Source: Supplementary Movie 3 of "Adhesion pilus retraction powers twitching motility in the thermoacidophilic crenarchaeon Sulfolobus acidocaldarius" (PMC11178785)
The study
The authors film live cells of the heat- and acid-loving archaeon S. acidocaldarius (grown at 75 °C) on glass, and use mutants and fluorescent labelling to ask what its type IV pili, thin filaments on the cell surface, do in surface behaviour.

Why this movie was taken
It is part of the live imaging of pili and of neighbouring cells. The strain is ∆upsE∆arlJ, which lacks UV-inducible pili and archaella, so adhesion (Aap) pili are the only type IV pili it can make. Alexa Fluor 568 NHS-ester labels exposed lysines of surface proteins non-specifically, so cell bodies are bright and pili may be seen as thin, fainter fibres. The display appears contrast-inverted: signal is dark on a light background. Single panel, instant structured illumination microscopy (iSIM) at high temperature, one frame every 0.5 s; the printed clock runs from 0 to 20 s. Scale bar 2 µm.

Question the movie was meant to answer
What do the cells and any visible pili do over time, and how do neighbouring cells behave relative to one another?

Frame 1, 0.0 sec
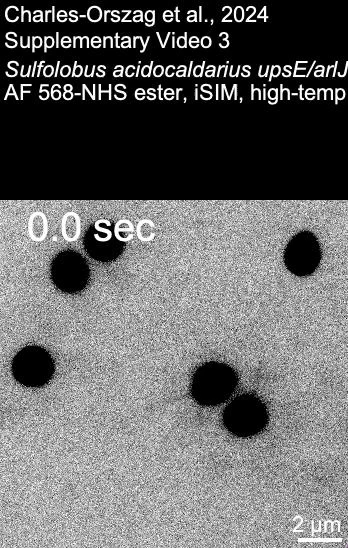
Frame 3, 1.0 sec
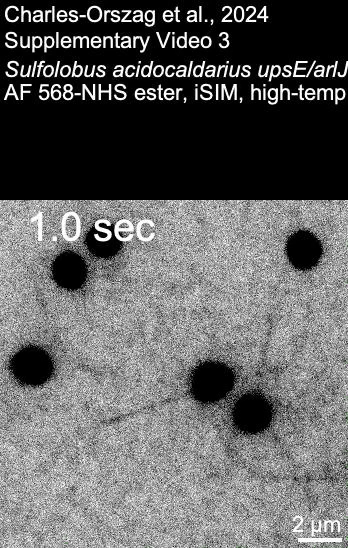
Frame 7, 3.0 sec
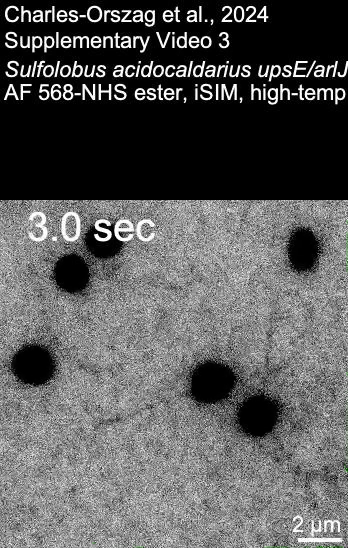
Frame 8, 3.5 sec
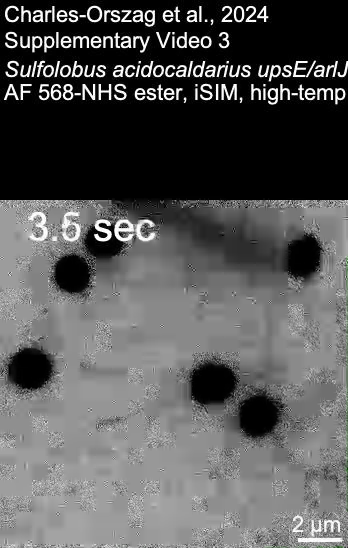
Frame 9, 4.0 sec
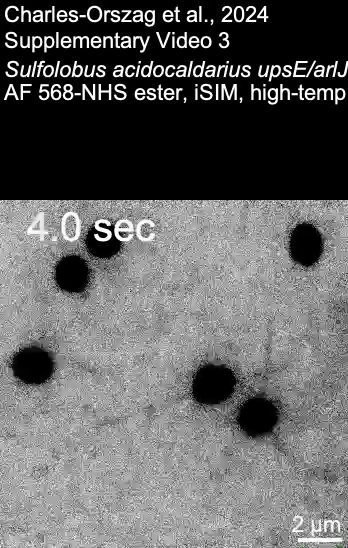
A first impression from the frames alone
The rocking cell moves along one narrow, slightly curved track, and its long axis turns with its position on that track. Seen: by eye, the cell's positions over 20 s spread over nearly 2 µm along one line but only a few tenths of a µm across it. The line bends: it is steep far from the central pair and more oblique close to it. Orientation seems tied to position. Far out (3.0, 4.0-4.5, 13.0-14.0 s) the long axis lies along the steep part. At mid-track (7.5, 16.0, 17.5, 19.5 s) it is oblique. At the innermost point (16.5 s) the cell is slightly wider across. The notes treat the shape changes as generic tilting on a flexible tether. Inference: a slack single tether should allow more isotropic wandering and free rotation. A nearly one-dimensional track with coupled rotation suggests a body held taut by a filament and swinging on an arc, held by two tethers, or rolling about a surface contact. The bend, if real, puts the pivot on the side facing the upper-left pair, where no fibre is resolved. The motion would then reveal an invisible tether. One-axis flow is the main alternative.

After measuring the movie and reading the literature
Tethered cells swing on arcs across the flow
A heat-loving archaeal cell swings along a narrow arc, and four similar cells in two other movies of the study do so too, each curving around a point upstream in the chamber's current, as if on an unseen short tether.

No experiment here switches off the flow or removes the pili, and no filament is resolved from cell to pivot. What follows is geometry, with cause inferred.

The lone cell at upper right does not wander freely. Over 20 s its centre spreads 1.9 µm along one track and 0.3 µm across, while a stuck neighbour barely moves. The track bends round a point about 3 µm to the upper left, and dropping damaged frames changes nothing. The long axis turns with position. The first reader's description holds.

Does it repeat? Four more rocking cells, three in Movie 2 and one in Movie 7, move on narrow tracks, so 5 of 5 confined rocking cells do; all five bend, two only weakly. The shape coupling is less general: it repeats in two of those four cells, fails in one and reverses in one with few usable frames.

The three Movie 2 cells swing along nearly the same axis (41-44°), with centres on the same side (131-134°). Something shared by the field must set this. Floating cells supply it: they cross Movie 2 towards -45 to -50° and Movie 7 towards 169-176°, at about 14-21 µm/s. The arc centre is upstream in 4 of 4 cells, in the two fields where flow has a known sense. In the main movie a single-frame streak at 154° matches the 155° centre in axis only. Movie 5 leans the same way (16 of 22 track axes near horizontal, one vertical streak), but is too coarsely sampled to count.

The best account is a pendulum: a tether anchored upstream, held taut by flow, with the cell swinging across the current. The first reader set taut tether against one-axis flow; the data favour both, with flow at right angles to the motion. If the swing is thermal, the main cell feels about 60 fN, or drag at about 10 µm/s. But the swing outlasts the predicted 0.3 s relaxation, two Movie 2 cells share slow excursions, and two of five force estimates demand faster flow than seen. A purely thermal driver is therefore doubtful. The tether's identity as an Aap pilus rests on the strain alone. The long axis turns about 2.4 times faster than the arc, and motion blur may contribute, so body rotation is undecided.

The paper names tethered cells, wobbling and convection separately, and Fig. 2b shows this cell without comment. Tethered Brownian motion and pili under flow are known in bacteria. What remains new is modest: arcs centred upstream in five archaeal cells, and a caution that flow shapes wobble in such chambers.

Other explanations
Flow pushing cells back and forth along the track: about 8%. Passers-by cross roughly perpendicular to tracks in Movies 2 and 7. For: two Movie 2 cells share slow excursions (r about 0.56; step differences r -0.01), fitting slow changes in flow direction.
Two anchors (sling) or a filament bundle: about 8%. Gives a narrow track but not the shared arc side in Movie 2; cannot be excluded for the single main-movie cell.
Rolling or pivoting under the body: about 5%. The main-movie pivot lies about 3 µm away, outside the cell.
Active pilus cycling along the central pair's visible fibre: about 4%. The track does point roughly towards that pair, but the fibre does not visibly reach the cell.
Drift or codec artefact: excluded by the stuck neighbour and by dropping bad frames.
Orientation part: motion blur is a serious rival. Passers-by are smeared to 130-160 px and area rises with elongation (rho 0.36). Against: elongation does not follow step size (rho -0.06, p 0.71) and over-rotation is not pure blur. Undecided.

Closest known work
Nearest: PMC11178785 (source, opened). Same: tethered, wobbling cells and chamber convection. Left as new: the arc, its upstream centre, and the link between wobble geometry and flow.
PMC5491521 (opened at passages): confined Brownian motion of tethered bacteria; nearly circular nanometre-scale maps with occasional aberrant ones, rather than a micron-long arc.
PMC3683016 (opened, first 12,000 characters): pilus-tethered E. coli displaced along imposed flow; cross-flow swinging not found in what I read.
PMC8383144 (opened at passages): convection considered possible in the 75 °C chamber; no tethered arc in those passages.
Not opened, search result only: PMC5746567 and PMC4180755, tethered Brownian objects as shear or force gauges. That physics is established.

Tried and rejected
Filament rotating about the fitted pivot (polar average): none resolved; a faint mark near the pivot in averages does not reach the cell. Cell-registered average: no attached fibre. Threshold 90 failed in tracking.
Against the reading: thermal relaxation of about 0.3 s predicts a correlation of about 0.2 at 0.5 s, but 0.67 is seen; wall drag or slow flow changes are needed. The third Movie 2 cell shows none (0.01) and has a weak bend. The first Movie 2 cell has a nearly straight track (R about 10 µm). The Movie 7 cell shifts position near 20 s, so its pooled arc mixes two states. In Movie 5, 6 of 22 axes and 2 of 10 curved centres disagree. Movie 10 gave one nearly immobile track. In Movie 4 passers-by move horizontally but there is no tethered cell to compare.

